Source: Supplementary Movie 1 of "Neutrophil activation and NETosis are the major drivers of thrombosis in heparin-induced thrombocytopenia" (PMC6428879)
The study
HIT is an immune reaction to the anticoagulant heparin, mediated by IgG antibodies against heparin/platelet factor 4 complexes. The authors examine how blood cells respond to these antibodies, using patient samples, mice and human blood in microfluidic channels.

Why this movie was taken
It belongs to a set of time-lapse films recreating the HIT condition outside the body. Fresh, citrated human whole blood was incubated with HIT patient IgG plus heparin (0.5 U/ml) at 37 °C, then perfused through a microchannel coated with von Willebrand factor at arteriole-like shear stress (67 dyne/cm²) for up to 30 min. Single panel, fluorescence microscope; the frames are labelled "Platelets in WB" (whole blood). Magenta should be platelets (anti-CD41 Alexa 647); other cells are not shown in this channel. No clock or scale bar is visible in the frames supplied; the frame interval and flow direction are not stated. The exact antibody sample is taken from the text, not from a label.

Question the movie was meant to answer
How does the platelet signal on the coated channel surface behave over time while the treated blood flows through?

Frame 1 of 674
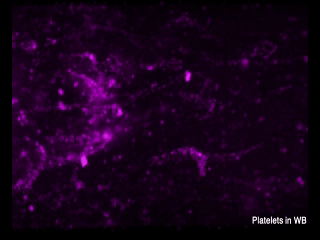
Platelets from human blood are already held on the von Willebrand factor (VWF) coating, some singly and many gathered into patchy aggregates. At arteriolar shear, platelets are normally caught when GPIbα binds the VWF A1 domain through short-lived bonds that let them roll; activation then switches integrin αIIbβ3 into its high-affinity state, giving firm adhesion and platelet-platelet cohesion. In HIT, IgG on PF4/heparin complexes also clusters platelet FcγRIIA, driving activation and granule release, which supplies more PF4. The same complexes can engage neutrophils and monocytes, unlabelled here. The experiment asks whether platelets primed this way keep accumulating, stay put or detach under flow.

Anti-CD41 marks the αIIb subunit whether or not the integrin is active, so the signal reports where platelets are and roughly how many, not their activation. Here small dots are probably single platelets or tiny clumps, while one broad, hazy mass is probably a multilayered aggregate extending out of focus. Other platelets line up in thin strands and arches across otherwise sparse surface, suggesting that they decorate something filamentous, perhaps stretched VWF or material from an unlabelled cell such as neutrophil DNA; citrate makes fibrin less likely. With deposits already present, this may not be the start of perfusion, and one frame cannot show which are growing.

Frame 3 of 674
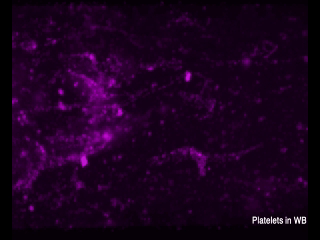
The platelet deposits hold their positions over these two frames, with no clear arrival, loss or rolling. The hazy aggregate, the isolated bright platelets or small clumps around it, and the thin arched strands all keep their outlines. Platelets held only by GPIbα-VWF A1 bonds would be expected to creep along the surface as those bonds break and re-form. Staying put under arteriolar shear therefore fits firmer attachment, probably through activated αIIbβ3, although the interval may be too short to reveal slow translocation and CD41 cannot report activation.

The strands also keep their course, so whatever the platelets decorate seems anchored well enough to resist drag for now. The deposits look slightly dimmer against a slightly brighter background, but a small uniform shift like this is more likely imaging variation than platelet detachment. Whether the aggregate is growing or has reached a plateau remains open.

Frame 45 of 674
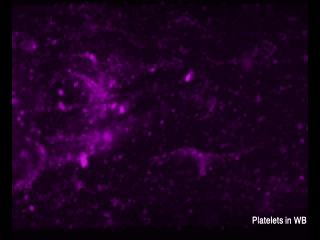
The platelet deposit is being remodelled under flow rather than clearly growing. Its broad core keeps its place and approximate extent, while small clumps pass it and weaker attachments yield. Several clumps appear briefly beside or beyond the core and move on toward the distant cluster, one after another along the line of the strands; one pauses just beyond the core and is gone a few frames later. They are too slow to be free in the stream, so they are probably translocating on short-lived GPIbα-VWF bonds or sliding along a filament, and their shared direction marks downstream. Late on, another clump slides along the core and stops at its downstream edge, a likely capture. Upstream, a small cluster drifts and thins to a few platelets.

At the very end several tethers give way together. The diagonal string of platelets between the core and the bright isolated clump loses nearly half its contrast, the branched strand's bent junction draws into a T, and the bright clump, which had been tilting, stays attached. The strands are therefore less rigidly anchored than they first looked. A flexible filament that yields as some contacts release would explain this, and either VWF fibres or neutrophil DNA could behave that way. Some fading could reflect strands lifting out of focus. Cohesion through αIIbβ3 probably holds the core together.

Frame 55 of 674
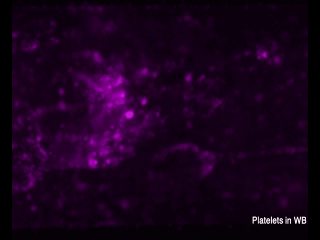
The platelet aggregate now shows its depth: it stands off the VWF surface into the flow, and its outer clumps are being dragged in one direction. The main change is abrupt. Single platelets on the coating blur together while clumps within the hazy mass and a distant cluster sharpen, so the focus probably moved into the lumen, perhaps across a recording gap. The lost dots are therefore not evidence of detachment, nor is the brighter, fuller mass evidence of growth.

Afterwards little moves until the last step, when the bright clump and its small neighbour at the aggregate's free edge shift away from the core, as does the distant cluster, while surface platelets behind the core stay put. In the same step a thin platelet-lined strand running downstream from the core disappears. A tether letting go would explain both the loss and the jump, although VWF bonds sliding under drag could also carry the clumps. Another clump appears beside the edge, either newly caught or moved into focus. The common direction is the one small clumps took earlier, so it is downstream. The T-shaped strand now appears as a hooked arch, though that switch coincides with the focus change.

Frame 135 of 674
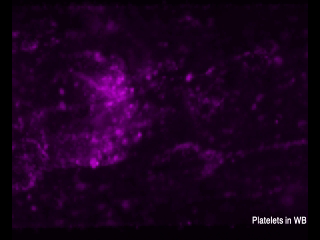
The aggregate is now shedding platelets from its downstream edge while its core holds. The bright clump creeps away from the core and closes on its smaller neighbour until the two form one elongated body. Most of that body then vanishes between two consecutive views, a small remnant hangs on, and it too is gone soon afterwards, so the attachments failed piece by piece. Earlier, the bright centre of the distant downstream cluster slides steadily away along the line of the strands and can be followed nearly to the field edge, leaving a sparse fringe. Neighbouring platelets stay sharp, so detachment explains these losses better than a focus change.

Slow creep followed by sudden loss fits a tether stretching, or VWF bonds sliding, until the load exceeds what the last contacts can bear. Drag on two joined clumps may have hastened this, but that is a guess. The steady slide of the cluster suggests that shed platelets can stay in contact with a strand as they leave.

Other small clumps edge downstream, and the core's margin becomes more knobbly and advances slightly, through stretching, new capture or both. The hooked strand loosens into a more diffuse patch; its long downstream arm becomes clearer and swings a little toward the aggregate's axis while staying attached. Shedding and rearrangement therefore proceed together, without clear net growth.

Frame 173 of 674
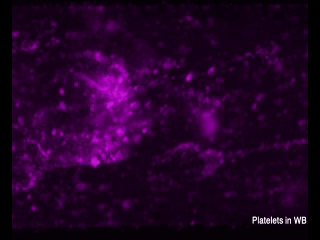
A sizeable platelet mass has now been caught downstream of the core, showing that the surface captures aggregates as well as sheds them. It appears abruptly beside the arched strand, blurred because it probably sits above the focal plane, then moves downstream by nearly a tenth of the field and also across the flow toward the neighbouring platelet patch. More than half of that movement comes in the first few frames; it then slows and becomes narrower and denser. Freely flowing material would cross the field almost at once, so something must be holding it. A tail drawn out toward the patch, and the sideways swing, suggest a tether there, perhaps VWF or DNA. It could be a circulating aggregate preformed by FcγRIIA activation, an embolus from upstream, or platelets coating an unlabelled leukocyte; CD41 alone cannot distinguish these.

Shedding continues nearby. A small clump beyond the core's edge creeps downstream, elongates, splits into separate spots and largely disappears, as if its cohesive contacts failed under drag. Upstream, late on, a few platelets slide from a loose patch to the core's rear edge and slow there. The core and the long strand stay anchored. The core looks slightly brighter, but so do other deposits, so the clearest local gain is the captured mass.

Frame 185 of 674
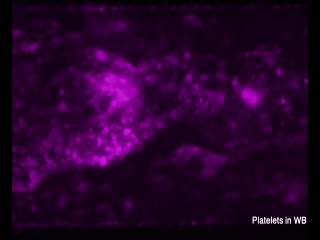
The aggregate has been pulled further downstream and now forms a longer raised band, but this happened in one abrupt step, with almost no movement afterwards. Single platelets on the coating blur while densely packed platelets in the core's downstream part sharpen, so the focus again moved into the lumen, probably across a recording gap. Focus alone does not explain everything: the bright clump on the core's free edge sits farther downstream, while surface platelets behind the core keep their positions. This suggests a cohesive mass, anchored at its base, leaning or stretching under drag, perhaps with new platelets captured along its edge.

The recently captured mass has left its site, so that capture was not stable. A compact mass now sits farther downstream and to one side; it could be the same body re-caught or a different one, since the transfer is not seen.

Afterwards all deposits brighten together without changing shape, which points to imaging rather than recruitment. Their stillness suggests the remaining bonds hold against drag for now.

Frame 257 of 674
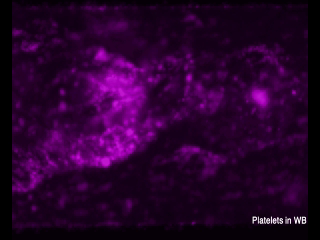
The aggregate is creeping downstream while staying attached, a slow deformation rather than a new round of large-scale shedding. The compact mass beyond the core slides farther along, fastest at first and then at a slower, steady rate, and a small clump ahead of it behaves much the same. Slowing under continued flow suggests that tethers are tightening or new bonds are forming, perhaps VWF bonds reinforced by αIIbβ3. The small clump just upstream of the mass breaks into fainter spots early, so local losses or rearrangements continue.

A separate bright clump appears on the downstream arch, moves along it for a few frames and is gone, so the arch can guide or briefly hold passing platelets without keeping them. The core's downstream margin and the bright clump on its edge advance slightly, while platelets on the coating behind stay fixed. This supports the earlier idea of a cohesive body anchored at its base and yielding to drag, although capture along the margin could contribute.

The downstream arch becomes longer and more continuous, and a beaded line of platelets emerges between the core and the mass. Platelets probably decorate filaments here, but VWF and DNA remain indistinguishable, and small focus changes could also reveal such strands.

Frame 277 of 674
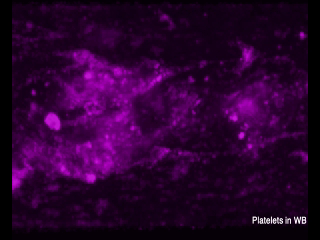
The platelet aggregate now looks like an open, stretched network, its downstream side drawn into tapered strands. It changed in one abrupt step and then barely moved, so a recording gap with a shift of field and focus is likely. Surface platelets behind the core and the downstream strand are displaced together, about a tenth of the field width in the upstream direction, so the view itself moved. Relative to them, the clump on the core's edge and the compact downstream mass, now hazier, both lie about a twentieth of the field farther downstream, and the edge clump also sits farther out across the flow. That fits continued stretching of a body anchored at its base, but the core's dimmer, looser look does not prove platelet loss.

A large, smooth oval body has lodged behind the core, far bigger than single platelets. It neither rolls nor slides, so it is firmly held. It may be a tight platelet aggregate or a platelet-coated leukocyte, which CD41 cannot resolve.

A small clump within the core brightens early and persists. Another bright spot appears suddenly near the end, just before a general brightening, so it is probably a platelet clump arriving on the aggregate rather than a display change.

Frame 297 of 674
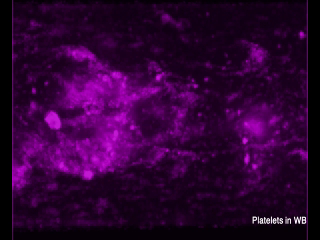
The platelet aggregates barely change for most of this interval, then rearrange in one abrupt step, probably across a recording gap. The hazy downstream mass and its three small clumps shift together, mostly across the flow and slightly downstream, so they seem physically linked. The oval body, isolated surface platelets and long strand hardly move, so this is not simply a shift of the field. Steady drag alone would not push a mass sideways. One tether may have released, letting the group swing on those remaining, or the core may deflect the local flow, but the transfer itself is not seen.

The core's upper tapered strand also loosens and reorients, and the clump beyond it shifts downstream and becomes more diffuse, consistent with contacts slipping or failing. The core stays anchored and looks denser on its downstream side, though compaction, new capture and a focus change cannot be separated. The late bright spot in the core noted earlier is gone, so it was not a stable capture.

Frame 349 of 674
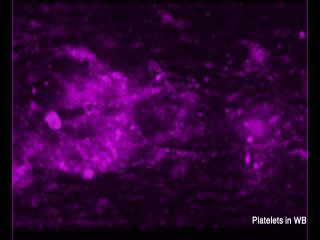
The aggregate is now holding against flow, with only slow local yielding and no clear net growth. In the downstream group, the small clump beside the hazy mass creeps downstream throughout, a little faster toward the end. The elongated clump next to it hardly moves, and the third shifts only slightly. The earlier note inferred that these clumps were linked. If so, the link is loose, because each now yields at its own rate, probably through separate tethers or differing numbers of VWF and αIIbβ3 contacts. Faster creep could mean that the clump's contacts are beginning to fail, but it has not detached.

The hazy mass loses some of its bright centre, through loosening or slight movement out of focus. A pair of small platelet spots beyond the core's upper strand rearranges and fades, consistent with minor contact loss. Within the core, spots near the lower downstream margin shift slightly and reorganize, while the margin barely advances. The oval body, surface platelets and long strand stay anchored.

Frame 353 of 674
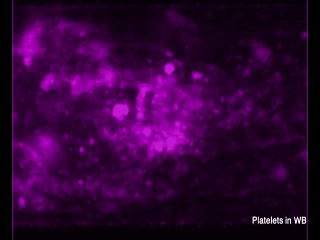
The platelet core has slid far downstream, so the stable hold seen before did not last. Its dense lower part, with its curved lower edge, now sits more than a fifth of the field width farther along and slightly across the flow. The oval body behind it has moved by almost the same amount and keeps its place relative to the core, so the rounded body there now is probably the same one. Basal anchorage therefore probably failed while αIIbβ3 cohesion held much of the mass together, until VWF bonds or other tethers caught it again. The body also deformed: the upper part no longer matches, an upright platelet strand has formed or become visible behind it, and the former downstream mass with its three clumps is gone from its site, perhaps swept ahead.

Distant surface deposits and the far strand keep their places but blur, so the field did not shift; the focus probably moved into the lumen. Hazy platelet patches now occupy the upstream area the core left, through new landings or material carried in.

The change is one abrupt step, probably across a recording gap, so its true speed is unknown and the slide itself was not seen. Afterwards everything stays put and only brightens slightly. The larger covered area favours local gain upstream, but focus limits that judgement.

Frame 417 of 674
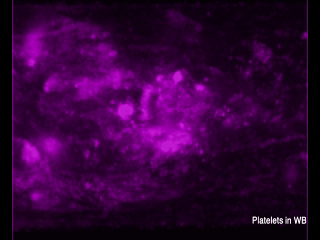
The rearranged aggregate is compacting and sliding downstream while staying largely attached, so the hold inferred in the last note was not rigid. The rounded body, the upright platelet strand beside it and the upstream hazy patches all advance, mostly in the middle of the interval, then slow. Distant surface platelets and the far strand barely move, so this is not a shift of the field. Drag probably lengthens tethers or slides VWF bonds until new contacts take the load.

The two clumps on one flank also move across the flow toward the core, while separate clumps on the opposite flank merge into a denser band. αIIbβ3-linked platelet contraction could draw them inward, but tether realignment or a small focus change could look similar.

Upstream, a bright clump appears midway, shifts slightly downstream and then stays, probably a newly captured aggregate. Far downstream, a small hazy mass fades and drifts, so local gain and loosening continue together.

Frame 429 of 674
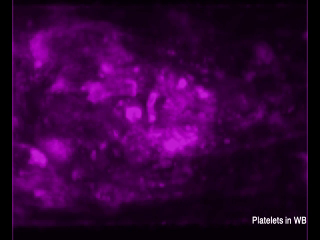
The aggregate held still for almost the whole interval, then compacted in a single abrupt step, probably across a recording gap that hides the true speed. Upstream clumps, the rounded body and small spots on one flank all moved downstream, whereas the core's densest band advanced less and distant downstream deposits hardly shifted, so a simply displaced field does not explain it. The rounded body closed on the upright strand, and the two clumps on the core's flank moved inward again.

This pattern resembles shortening along the flow as well as across it. Drag could push loosely held material against a better-anchored core, while platelet actomyosin pulling through αIIbβ3 could draw it together; this movie cannot separate them.

The distant strand and surface platelets blurred while the upright strand sharpened, so the focus probably moved farther into the lumen. The angled strand now distinct in the upstream patch may therefore be newly visible rather than newly formed, and net platelet gain remains uncertain.

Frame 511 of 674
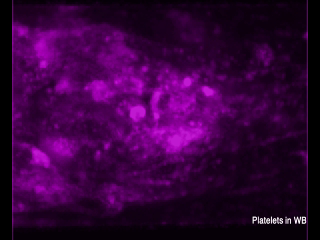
The platelet aggregate now creeps downstream as a linked body instead of continuing to compact. The rounded body, the upright strand and the dense band advance by similar small amounts, fastest early, and the two flank clumps slightly more, while distant downstream deposits stay fixed. αIIbβ3 contacts probably hold the pieces together while basal tethers or VWF bonds yield. Later the forward creep nearly stops and the whole body drifts a little sideways. The strand and flank clumps take part, so this is mostly a shared shift, perhaps a swing on remaining tethers; the dense band moves most and only slightly closes on the strand.

Early on, many small platelets sharpen across the coating as the upstream angled strand and a neighbouring clump blur. Focus probably moved back toward the surface, so these dots are not a sudden wave of adhesion. At about this time a platelet clump appears at the margin outside the flank clumps, slides unevenly along it past them and is lost to view, so the margin holds passing clumps only weakly. Fine platelet lines aligned with flow also emerge beside the core, as expected for platelets on flow-stretched VWF, although DNA remains possible.

The upstream margin gains hazy signal late, perhaps from new capture or incoming aggregate. No large piece visibly breaks away.

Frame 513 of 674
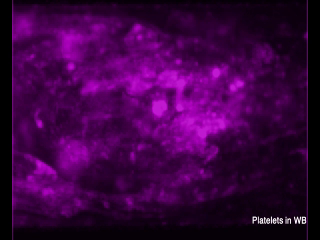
The platelet aggregate has slid downstream as a linked body, much farther in one abrupt step than during the whole preceding creep, and then holds still. The step probably spans a recording gap. The rounded body, upright strand, dense band and flank clumps move by broadly similar amounts, also slightly across the flow, while distant downstream deposits stay fixed. This supports cohesion, probably through αIIbβ3, outlasting the basal bonds, which slip and then hold again.

The body also deforms. The rounded body lags the strand slightly, and the flank clumps move farthest. A dense patch that sat upstream now abuts the strand's end, as if looser material caught up with a better-held part. The outermost flank clump resolves into two spots, through partial separation or rotation.

Upstream, a wedge-shaped deposit barely advances, so anchorage varies locally. The small hooked strand and the clump on the upper margin could be new captures, carried-in material or structures brought into focus. The core looks fuller, but net platelet gain remains unproven.

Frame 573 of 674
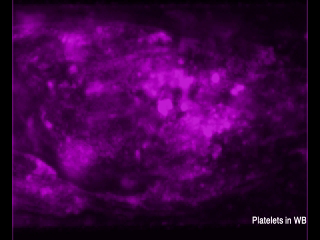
The aggregate's core creeps downstream, then comes to rest, while the clumps on its flank are drawn toward it. The rounded body, strand and dense band advance together early and nearly stop later, so the linked body again finds a hold, perhaps as tethers tighten or VWF and αIIbβ3 contacts take up load. The upstream wedge and far strand stay fixed.

The two flank clumps first drift downstream, then shift slightly upstream as well as inward, the inward movement coming in fits with some slipping back. Simple drag would not pull them against flow. This modestly favours platelet contraction through αIIbβ3, though elastic recoil or altered flow around the core remains possible. The outer clump's two spots draw together again, so their apparent separation was not lasting.

The margins exchange platelets faster than the core. The clump on the upper margin slides quickly downstream, flattens into a cap and then halts, showing that it was weakly held before being arrested. On the opposite margin a bright platelet patch appears, moves downstream and is gone within a few frames, a passing aggregate held only briefly. A small upstream spot appears early and persists, a possible new capture. No large embolus leaves the core, and net platelet gain remains unclear.

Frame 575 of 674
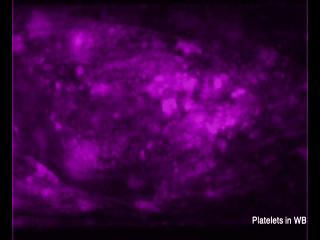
The aggregate compacts from several sides while its rear catches up with its front. Upstream clumps slide farthest downstream, the rounded body and upright strand follow by less, and the leading flank clumps advance least, while distant downstream deposits stay fixed. The change is one abrupt step, probably across a recording gap, so its speed is unknown.

The flank clumps also move inward, and the dense band and a small clump on the opposite side shift toward them. Convergence from both flanks is hard to explain by drag along the flow alone and modestly strengthens the case for platelet actomyosin pulling through αIIbβ3, although tether realignment or deflected flow could contribute.

The margins are held more weakly: the cap on the upper margin now appears much farther downstream, if it is the same clump, and a patch beside the opposite margin has also slid, while the wedge's base stays put. Hazy material at the upstream edge may be newly caught or carried into view, so net gain remains unproven.

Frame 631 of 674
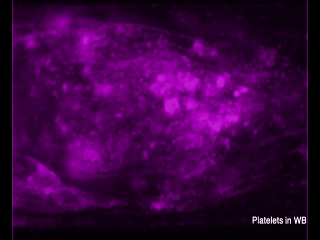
The aggregate keeps shortening along the flow, its rear catching up with a better-held front, and this time the movement is continuous. The hazy clump at the upstream margin slides farthest and the clumps behind the core advance less. The rounded body and dense core barely move, and distant downstream deposits stay fixed. Most of this sliding comes early and then slows, so tethers are probably tightening, or new VWF and αIIbβ3 contacts are taking up load as looser material packs against the core.

The flanks no longer converge clearly, so this interval fits drag against an anchored core at least as well as platelet contraction.

The margins yield more than the centre. The cap on the upper margin keeps sliding and rounds up into a clump, with a piece drawn out ahead of it downstream that is nearly pinched off by the end, as if drag were stretching the contacts between them. The patch on the opposite margin slides but slows. The wedge between channel edge and aggregate holds. A clump on the core's leading flank again resolves into two spots, as it did before. No large embolus leaves, and net gain is not evident.

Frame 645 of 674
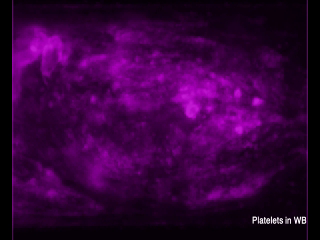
A large, cohesive platelet mass has arrived at the upstream end of the aggregate, the clearest local gain in some time. Its folded lobes, one curled into a loop with a fine tail, resemble a flexible sheet or rope rather than platelets accumulating one by one. It could be an embolus or preformed HIT aggregate re-caught here, or upstream deposit that slid in and buckled. It continues beyond the field edge and does not move after appearing, so it is held despite drag.

The core slides downstream as a linked body in the same abrupt step, probably across a recording gap. The rounded body, dense band and leading clumps keep much of their spacing, so αIIbβ3 cohesion probably again outlasts basal bonds. The wedge's base stays put.

The upper-margin cap is no longer recognizable, while an elongated deposit lies farther downstream along the opposite margin, perhaps the patch that was sliding there. Afterwards only brightness varies, so the new arrangement holds. A simultaneous focus change leaves total platelet gain uncertain.

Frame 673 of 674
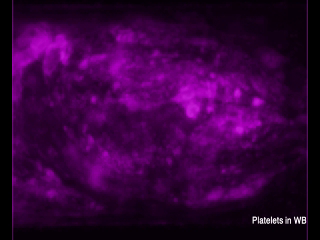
The newly arrived upstream mass stays attached but yields to drag, while the core holds. Its lobes keep their places at first, then, midway, shift slightly downstream in a short step. The loop's far limb swells and bends, its fine tail fades, and the compact bright clump behind it spreads into a broader, hazier lobe. The mass therefore behaves like flexible, platelet-covered material secured at its upstream end, with cohesion probably through αIIbβ3; some softening could be movement out of focus.

The rounded body, dense band and leading clumps barely advance, so their attachments carry the load for now. A small spot beside the mass appears and then fades, so it was not a stable capture. Some small platelets near the opposite margin become clearer, but slight refocusing could explain this.

As the film ends, large platelet deposits persist under flow, still deforming without visible embolization in this interval. CD41 alone cannot show whether VWF, neutrophil DNA or both anchor them.

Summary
Platelets caught on VWF through GPIbα, and probably bound together through αIIbβ3, form a thrombus that keeps deforming under arteriolar shear. In HIT, FcγRIIA clustering is known to drive their activation (PMC10179321); this movie does not test that. No clock is visible, so times are frame numbers.

At frame 1, platelets already form a patchy core and filament-like strands on a largely sparse surface. Small clumps slide past along the strand lines, and by frame 135 the downstream edge has lost clumps, piece by piece. By frame 173 a large mass has been caught, only to leave that site by frame 185. The core stretches until frame 353, when much of it has slid downstream by more than a fifth of the field. The deposit then compacts and slides as a linked body, with steps at frames 429, 513 and 575. A folded mass appears upstream by frame 645 and yields slightly before the end. Abrupt steps probably cross recording gaps, so their speeds are unknown.

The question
The movie answers partly. Platelet deposits persist and spread rather than washing away. The share of the field above a quarter of each frame's own brightness range rises from about 16% (frame 1) to 22% (173), 39% (349) and 62% (513), then levels off at 62–66% to the end. Net accumulation is therefore likely up to about 513, with little further spread afterwards, although thickness is unknown. Growth is neither smooth nor static: capture (173, 645), loss (135), brief passage of clumps, sliding and compaction (353–645) occur together. Haze, focus changes, brightness steps and recording gaps prevent a reliable rate or platelet count. This film has no control antibody or heparin-free blood, so it cannot attribute the behaviour to HIT IgG.

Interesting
First, platelets line anchored strands that bend and persist (frames 1–349), and small clumps slide along the same lines. Companion films labelled neutrophils and DNA in whole blood show one shift of view of about the same size, a tenth of the field, and a similar outline, so they probably follow the same thrombus; both signals build up there, and DNA bundles run roughly parallel to some of these lines. Neutrophil DNA is thus a strong candidate for part of the scaffold, but the arched strand does not match a bright DNA bundle, so VWF remains possible. Simultaneous imaging of platelets, DNA and VWF while adding DNase I or ADAMTS13 would separate these.

Second, the thrombus slides as a linked body and stops again (353, 511–573, 645), suggesting that cohesion outlasts basal adhesion. My confidence is moderate, because the largest steps probably cross gaps. Continuous imaging through depth while blocking GPIbα or αIIbβ3, and while varying shear, would test which bonds yield.

Third, the flanks converge across the flow (417–429, 573–575), with slight movement against it (by 573). Platelet contraction may add to drag-driven packing, but confidence is low: tether recoil, deflected flow or refocusing could look similar, and convergence was not clear by 511 or 631. Adding blebbistatin after the thrombus forms, with flow mapping and a flow-stop test, would distinguish active pulling from drag.

